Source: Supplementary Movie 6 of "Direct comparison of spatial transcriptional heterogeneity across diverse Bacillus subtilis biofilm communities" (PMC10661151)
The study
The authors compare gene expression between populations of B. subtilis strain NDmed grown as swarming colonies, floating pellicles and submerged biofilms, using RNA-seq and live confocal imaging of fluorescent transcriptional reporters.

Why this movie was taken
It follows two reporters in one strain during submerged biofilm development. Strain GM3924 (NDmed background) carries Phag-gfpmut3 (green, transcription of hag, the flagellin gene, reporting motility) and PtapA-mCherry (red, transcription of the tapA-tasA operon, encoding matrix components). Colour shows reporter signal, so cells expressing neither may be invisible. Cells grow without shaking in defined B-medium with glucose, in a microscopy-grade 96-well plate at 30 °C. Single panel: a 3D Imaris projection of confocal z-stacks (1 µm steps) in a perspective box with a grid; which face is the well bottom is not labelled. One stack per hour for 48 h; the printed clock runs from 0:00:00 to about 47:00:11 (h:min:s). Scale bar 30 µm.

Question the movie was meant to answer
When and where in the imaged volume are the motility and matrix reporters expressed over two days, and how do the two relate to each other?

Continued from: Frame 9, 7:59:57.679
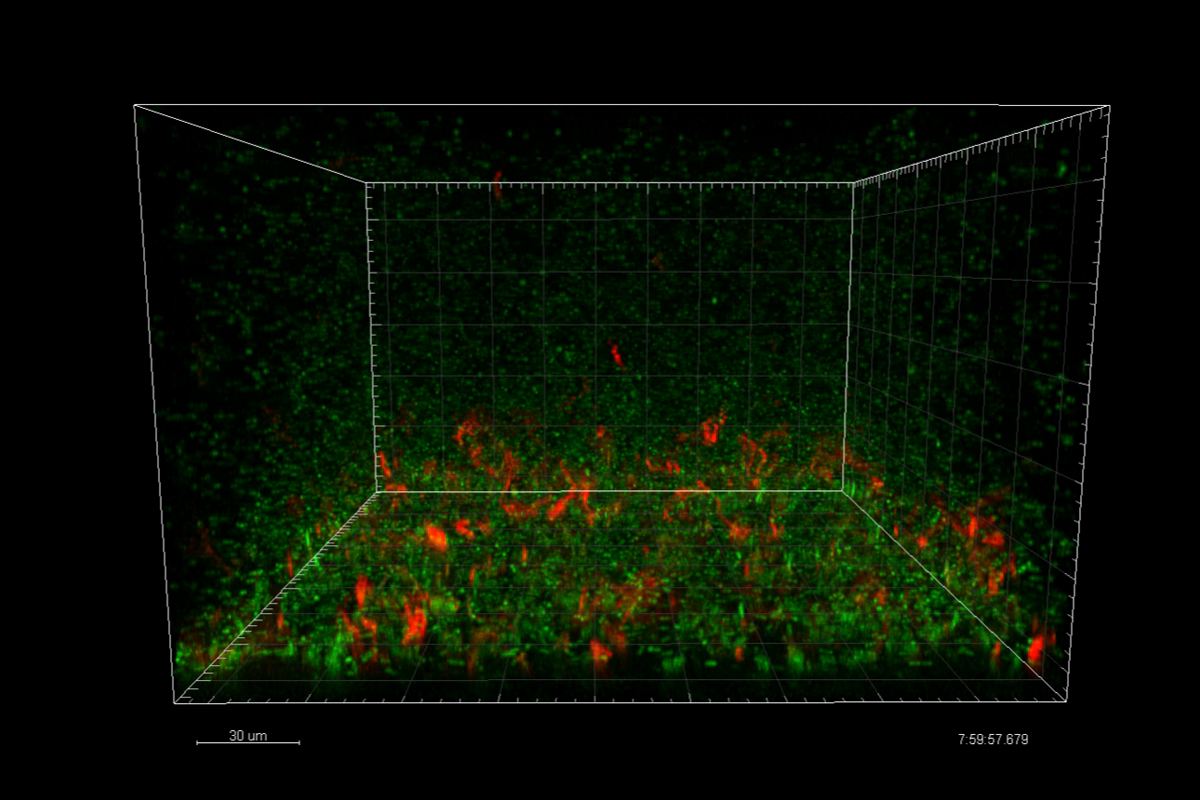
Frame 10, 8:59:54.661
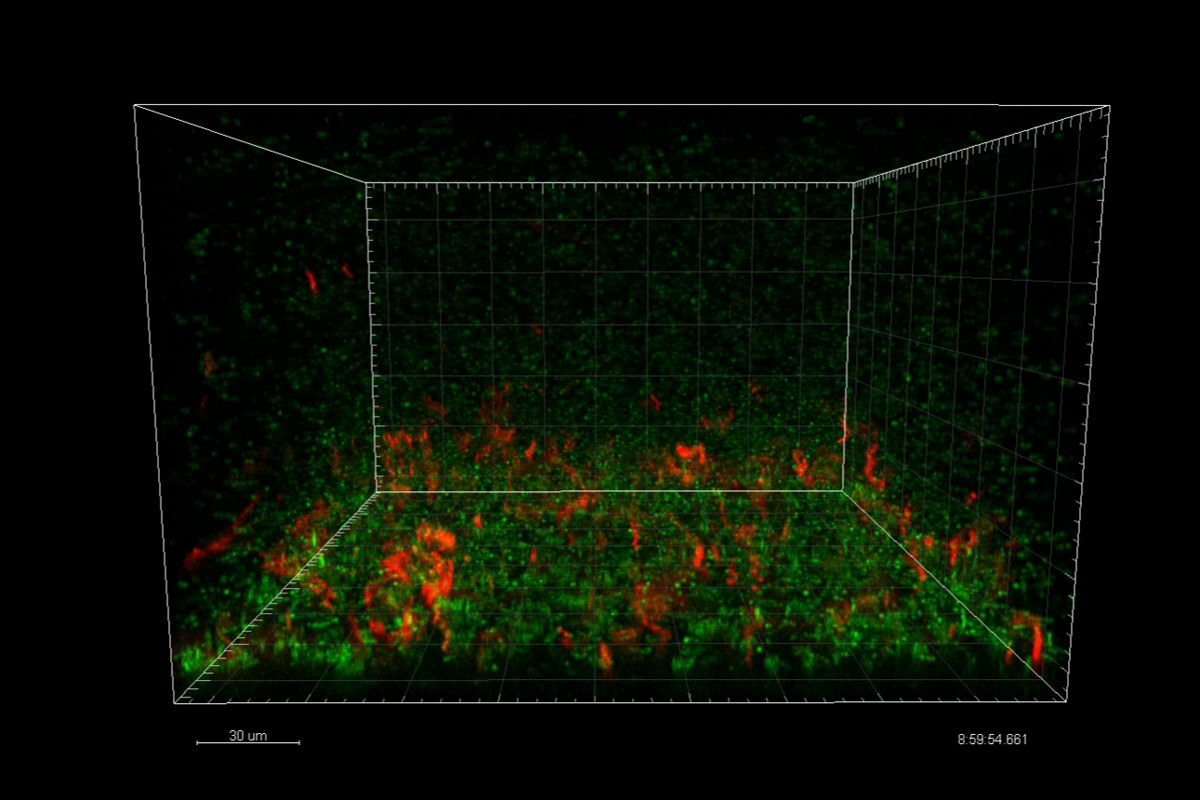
The matrix-producing minority gathers in one place more than it expands. At the left of the base, where separate tapA-positive clumps stood, a broad folded mass of bright chains now curls around a pocket containing hag-expressing cells, and it accounts for nearly all of the small rise in basal tapA signal. Joined chains growing and buckling between existing clumps could produce this shape, but the mass is large for one hour's growth, so clumps probably shifted together or captured passing chains. The central aggregate's tapA signal stands out more from its hag-positive cells, which could reflect renewed matrix transcription or simply fewer overlapping motile cells.

More diffuse, weakly tapA-positive strands rise at the back of the base, where last hour's arches have been rearranged, and a long strand has appeared at the far left. The floating pieces are again in different places, so matrix-expressing chains still move through the liquid. Hag-expressing single cells are dimmer and somewhat sparser there, but stay dense at the base, so neither programme has displaced the other.

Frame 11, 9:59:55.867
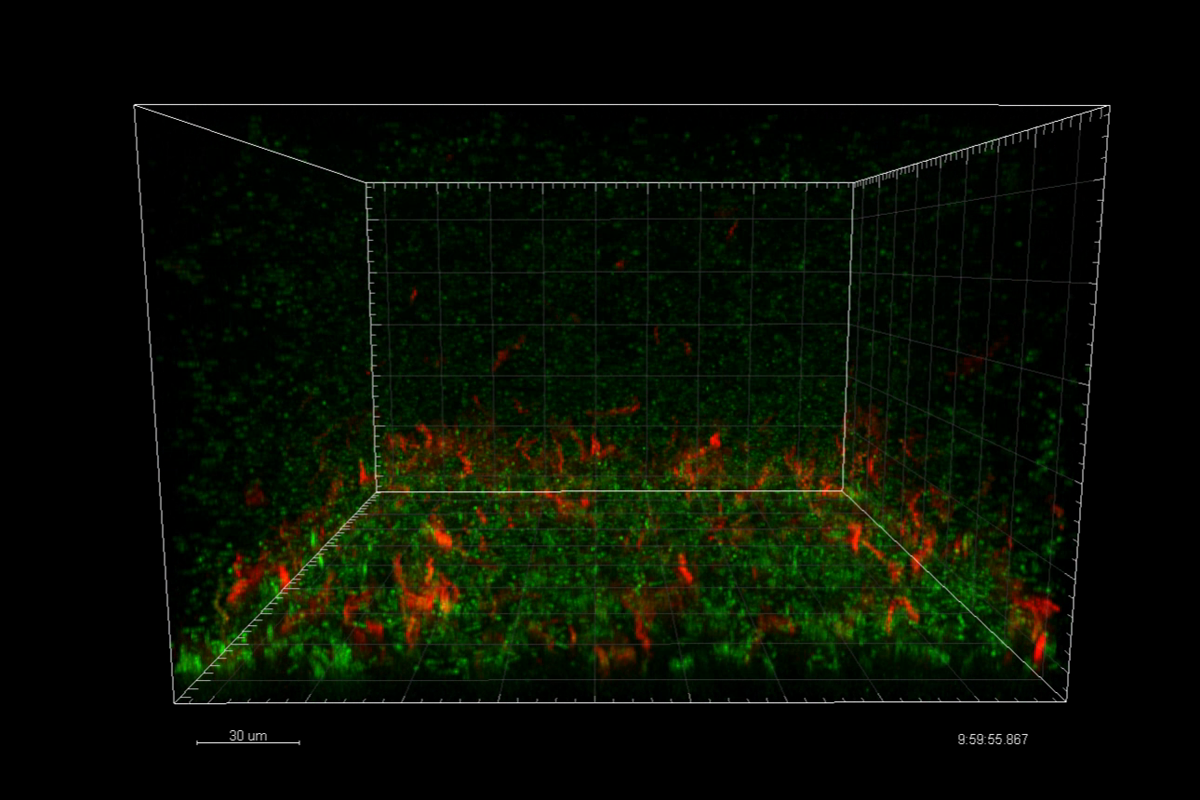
The matrix-producing chains are spreading out rather than building up, and basal tapA signal falls again by about a fifth. The broad folded mass of tapA-expressing chains at the left of the base has opened into a smaller tuft of strands and a separate bright clump. Losing that much bright biomass within an hour is too fast for dilution of stable mCherry alone, so chains probably detached or shifted, as expected if they had only gathered there loosely.

Meanwhile, more short tapA-positive strands stand along the back and right of the base, and several more float at mid-depth and higher, some of which could have come from the broken mass. Continued tapA transcription and chain growth could also contribute.

Hag-expressing cells change little: they stay dense at the base between the chains and dimmer in the liquid. The two programmes thus remain interleaved, with mixed signal in the left tuft still unresolved.

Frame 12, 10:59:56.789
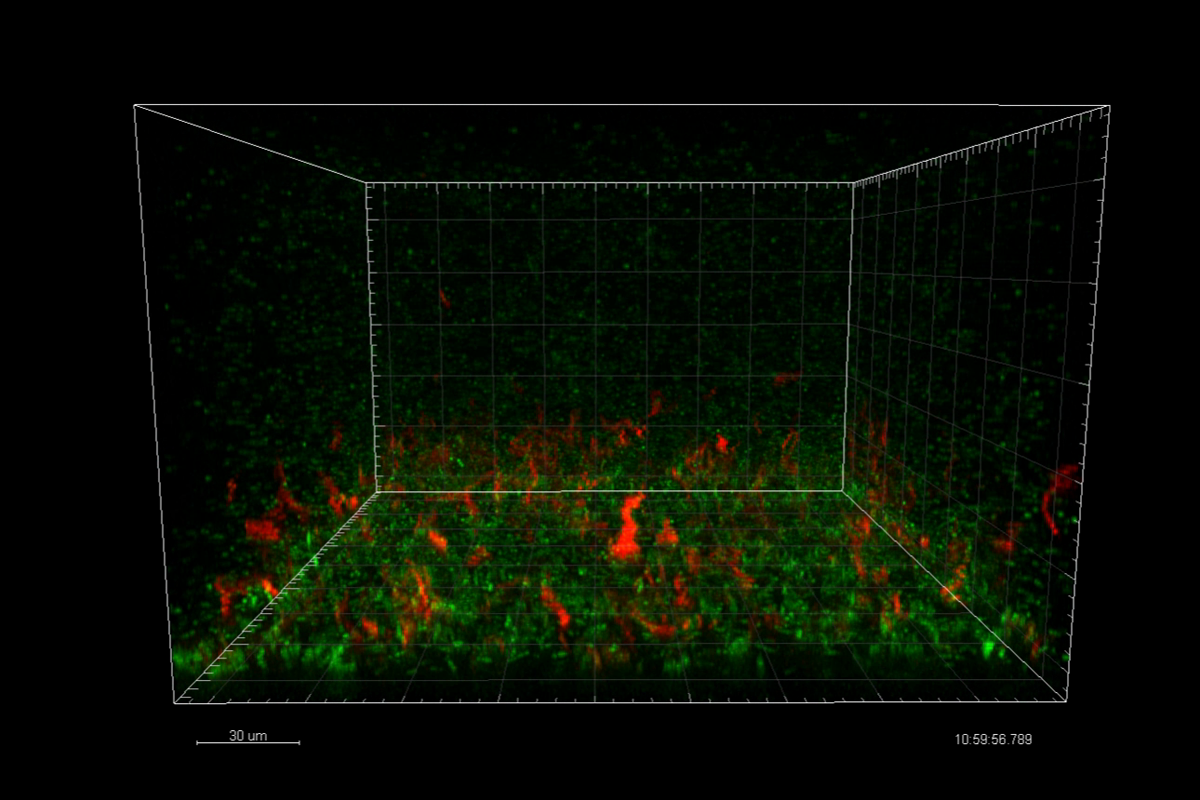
The matrix-producing community is still rearranging more than building. A thick, intensely tapA-expressing bundle of chains now stands near the centre of the base, where an hour ago there were mostly hag-expressing cells and faint strands. Chains this bright need prior transcription, so the bundle probably settled or shifted in already expressing tapA. It is bulkier than any piece seen floating last hour, so it may have come from outside the volume or formed by clumping.

Elsewhere, the left tuft has thinned to narrow strands mixed with hag signal, while the compact clump behind it persists, so anchorage still differs between clumps. The strands at the back look dimmer and more diffuse, which could reflect lower tapA transcription with dilution, or chains loosening. Fewer tapA-positive pieces float in the upper liquid, fitting some settling, although drift out of view would look the same.

Hag-expressing cells change little, staying dense between chains at the base and dimmer above.

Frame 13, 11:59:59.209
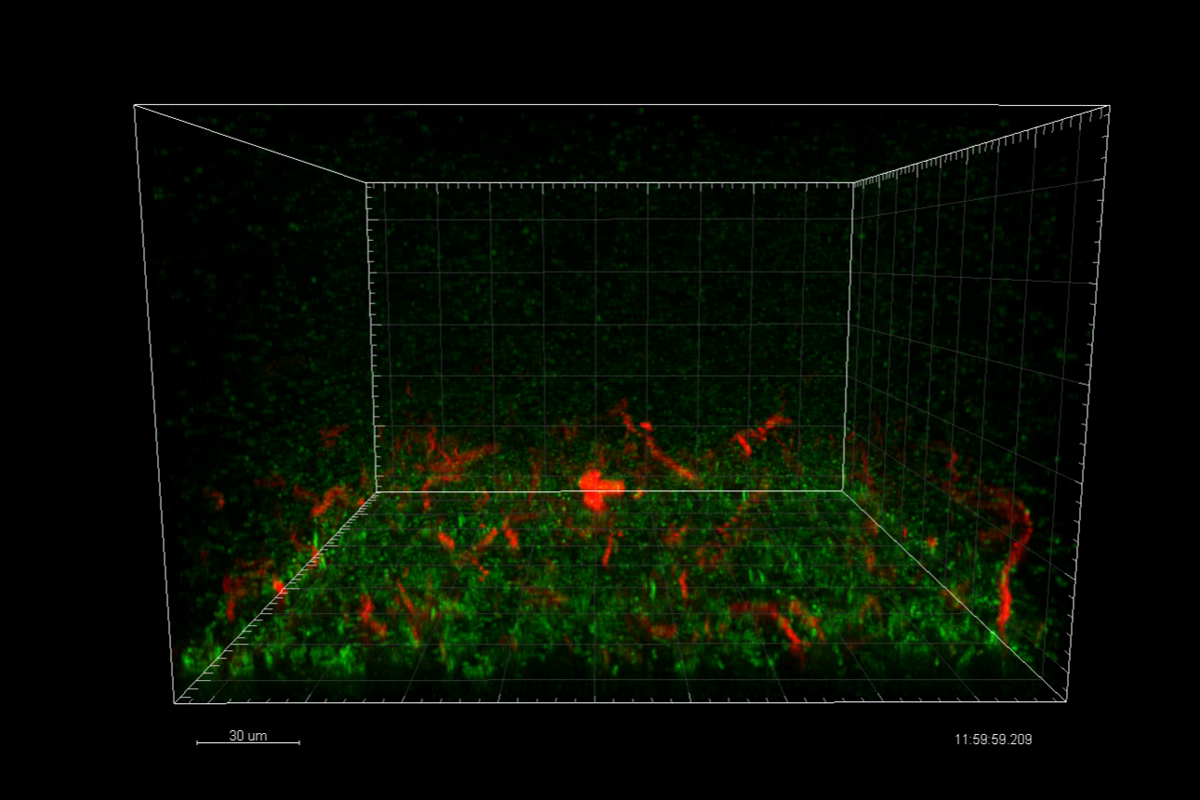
The matrix-producing minority is now concentrated in fewer, more distinct chains, while hag-expressing cells hold more of the base between them. The intensely tapA-expressing central bundle has probably shifted and folded into a compact, lobed clump further back or higher up, though a different clump could have replaced it. That mobility supports its arrival as a loosely held aggregate.

Longer tapA-positive strands now slant through the lower liquid at the back, and a long cable arches up from the right side of the base, where a shorter curved chain hung an hour ago. Chain elongation may contribute, but capture or settling of drifting chains probably does too, as the upper liquid has lost its last clear tapA-positive piece.

The left tuft and much of the diffuse tapA signal have faded, consistent with reduced transcription plus dilution, or with chains leaving. Suspended hag-expressing cells are slightly dimmer again, while basal ones stay bright, so motility gene expression is increasingly weighted toward the base, unless overlying liquid or scattering distorts the comparison.

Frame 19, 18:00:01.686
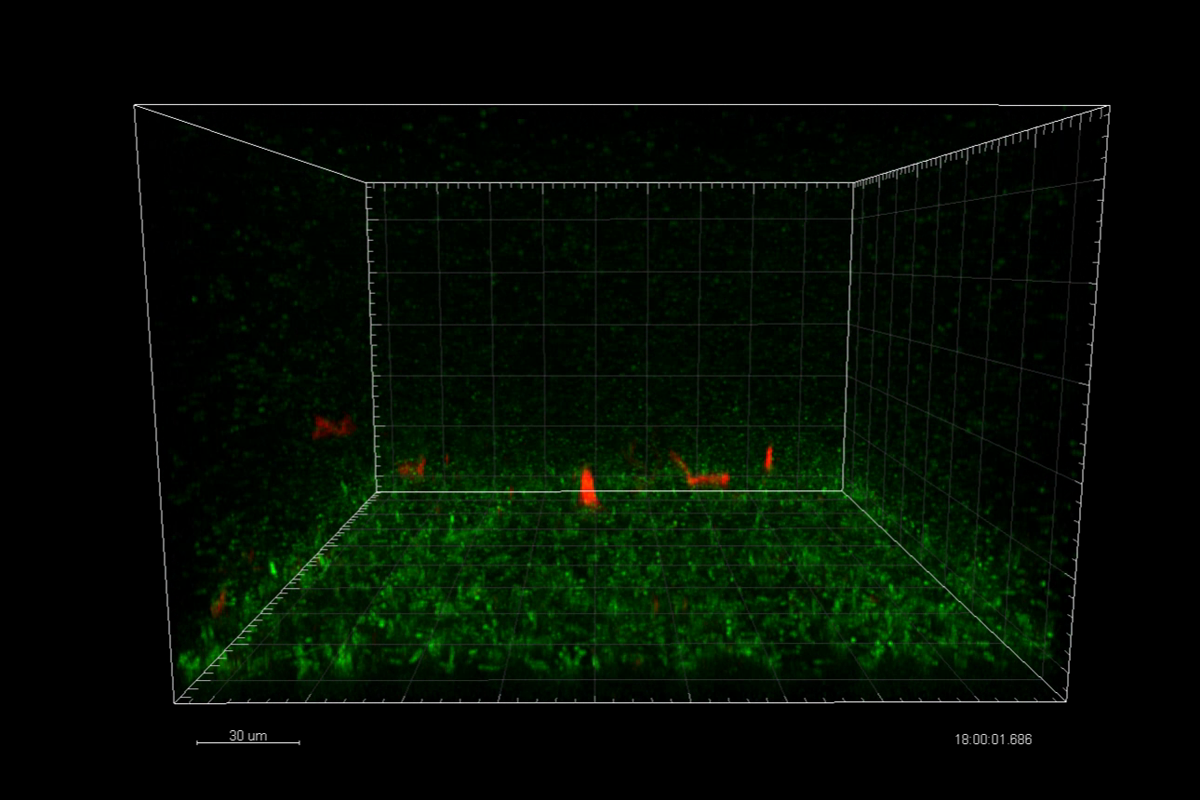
The matrix-producing minority has collapsed to a few remnants, leaving hag as almost the only reporter signal at the base. tapA-positive chains were still rearranging at 13 h, thinned mainly from 14 to 16 h, and by 18 h only a handful of bright pieces remained.

Some chains drifted off or broke up, but a V-shaped pair near the front faded almost in place between 14 and 17 h, losing at least half its signal each hour, which points to genuine loss of reporter. Repressed tapA with dilution by growth could explain this, yet the pair did not lengthen, so daughter cells probably separated and left, or cells lysed. Lysis is plausible: in the study's companion movie of another NDmed strain, propidium iodide marks many damaged cells at the base by this age. Bleaching could contribute.

The central clump narrowed but kept its place and stayed bright throughout, so I was wrong to call it loosely held; its cells probably still express tapA or have stopped diluting mCherry. Hag-expressing cells form a more continuous basal layer and remain sparse and dim above. GFP alone cannot show that they still swim, and cells expressing neither reporter may lie among them unseen.

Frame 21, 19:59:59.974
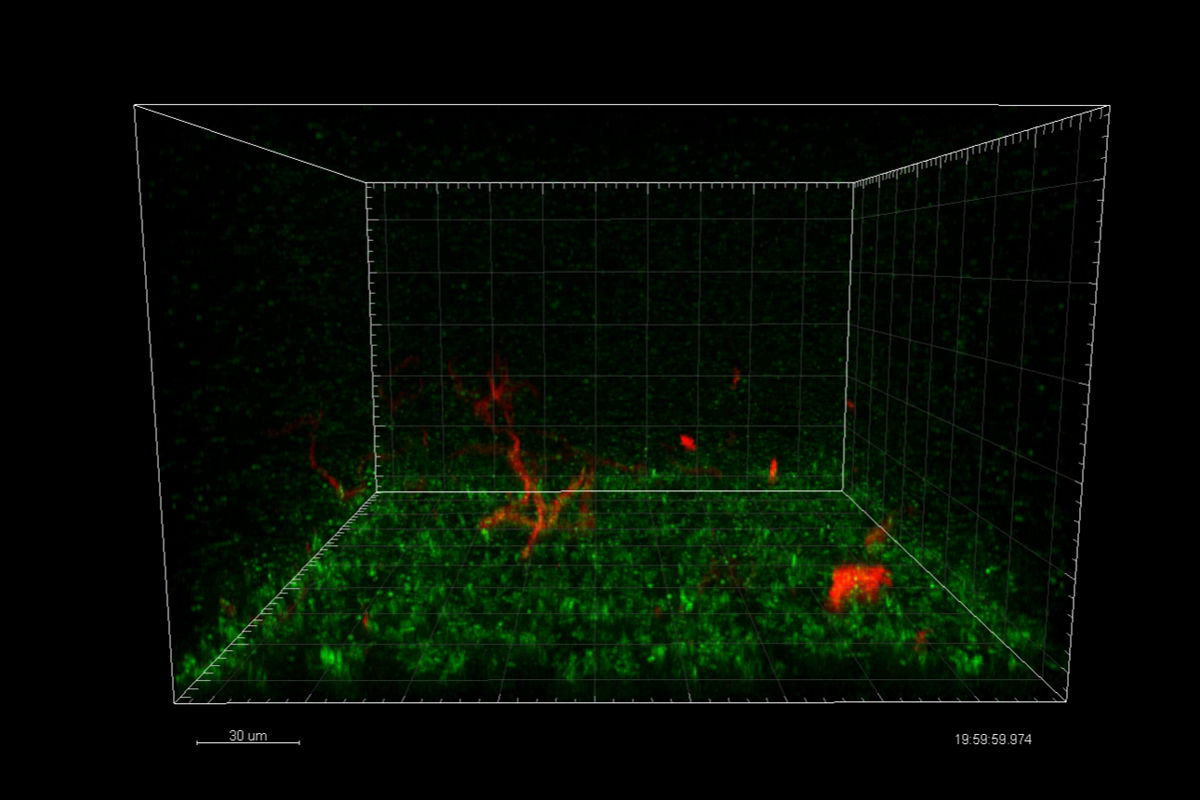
Matrix-producing chains are returning mainly by arrival, so the collapse I described at 18 h was local and not a community-wide end to tapA expression. By 19 h, a tangle of dim tapA-expressing chains hung in the liquid, clear of the base; by 20 h, branching bundles of chains ran from that height down into the hag-expressing layer. This order favours drifting chains that sank and caught there, probably with some elongation, over outgrowth from the base. A bright, blocky tapA-positive mass appeared at the right within the last hour, too large for local growth alone.

The bright central clump held its place until 19 h, then vanished without fading first, which points to detachment; its anchorage was lasting but not permanent. The bent chain behind it instead dimmed nearly in place, again suggesting loss of reporter.

Hag-expressing cells still carpet the base. Mixed signal where chains cross them could be overlap or switching cells.

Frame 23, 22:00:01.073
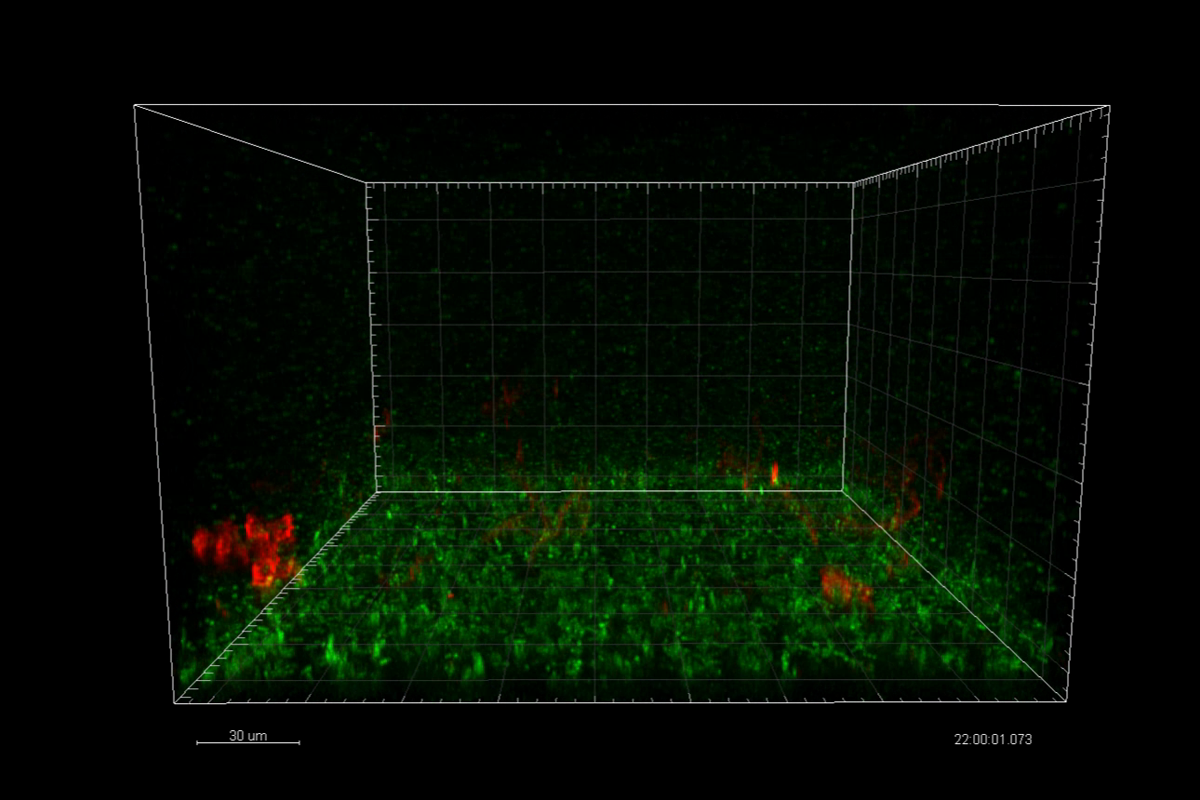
Matrix-producing chains reach the base, but few stay strongly tapA-positive, so the return at 20 h has not rebuilt a lasting mat. The branching bundle kept its outline while its mCherry weakened, by about half at 21 h and to a faint trace at 22 h, with its upper part also breaking up. The blocky mass at the right opened into an arch, then dimmed to a ragged remnant with about a third of its signal. Reduced tapA transcription with dilution could contribute, but the bundle did not visibly lengthen, so daughter cells probably separated, or cells lysed or shed their contents. A small compact piece at the back stayed bright throughout, so bleaching did not dim all chains alike, although cells still making mCherry could replace bleached protein.

New matrix-expressing material still arrives: a large, bright, folded mass appeared at the left edge after 21 h, where only a small clump stood, too much for local growth in one hour. Faint chains also appeared at the back right. Hag-expressing cells still carpet the base, little changed, and remain dim above.

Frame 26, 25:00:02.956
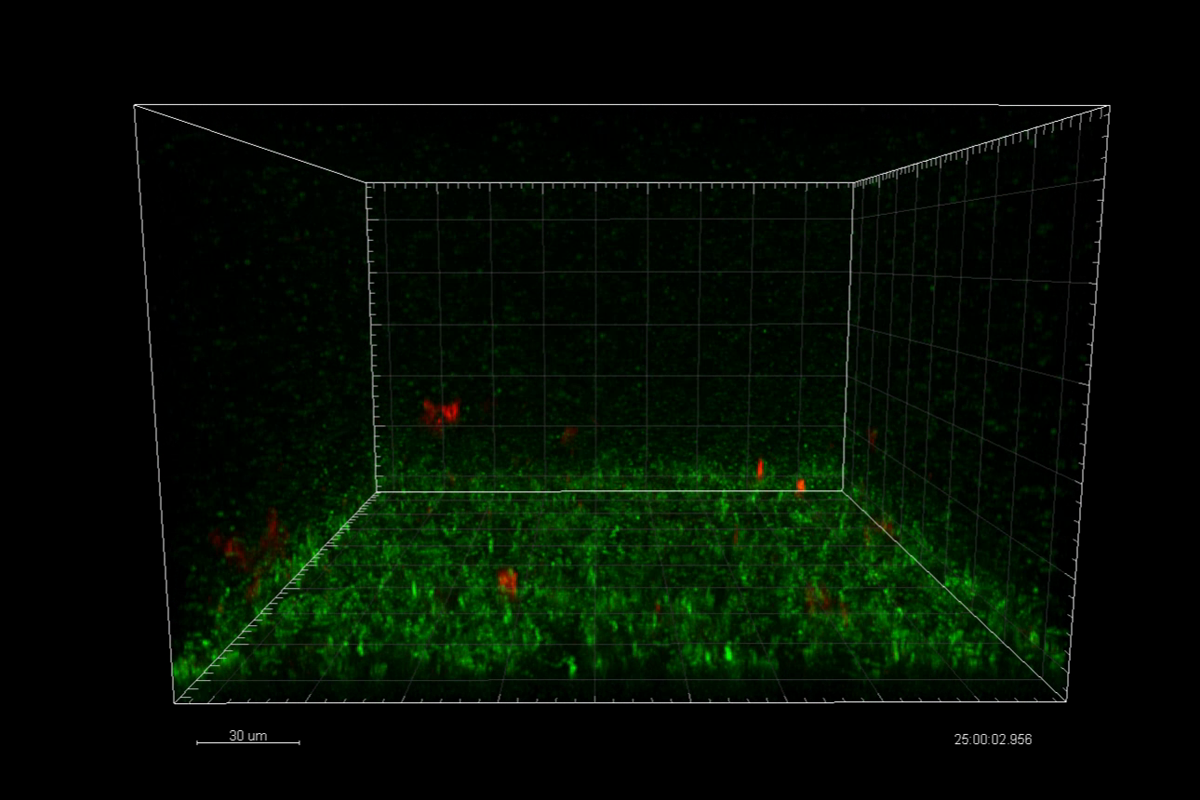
Matrix-expressing chains now follow a repeated course near the base: they arrive bright, then lose tapA reporter over the next few hours. The large mass at the left edge kept its rough outline while its mCherry fell by half or more each hour, leaving a faint, broken trace by 25 h. The right-hand remnant faded similarly, and the branching bundle was almost gone by 24 h. Neither spread as dilution by growth of joined chains would require, so cells probably separated and left, or lysed, as tapA transcription fell. Hourly bleaching could also contribute, since separate chains fade at similar rates.

New tapA-positive pieces still arrive, including a basal clump at 24 h and a suspended one at 25 h, so matrix-expressing cells persist outside this volume. Hag-expressing cells still carpet the base and occupy space the fading chains held, with no sign of a surge; those in the liquid remain dim.

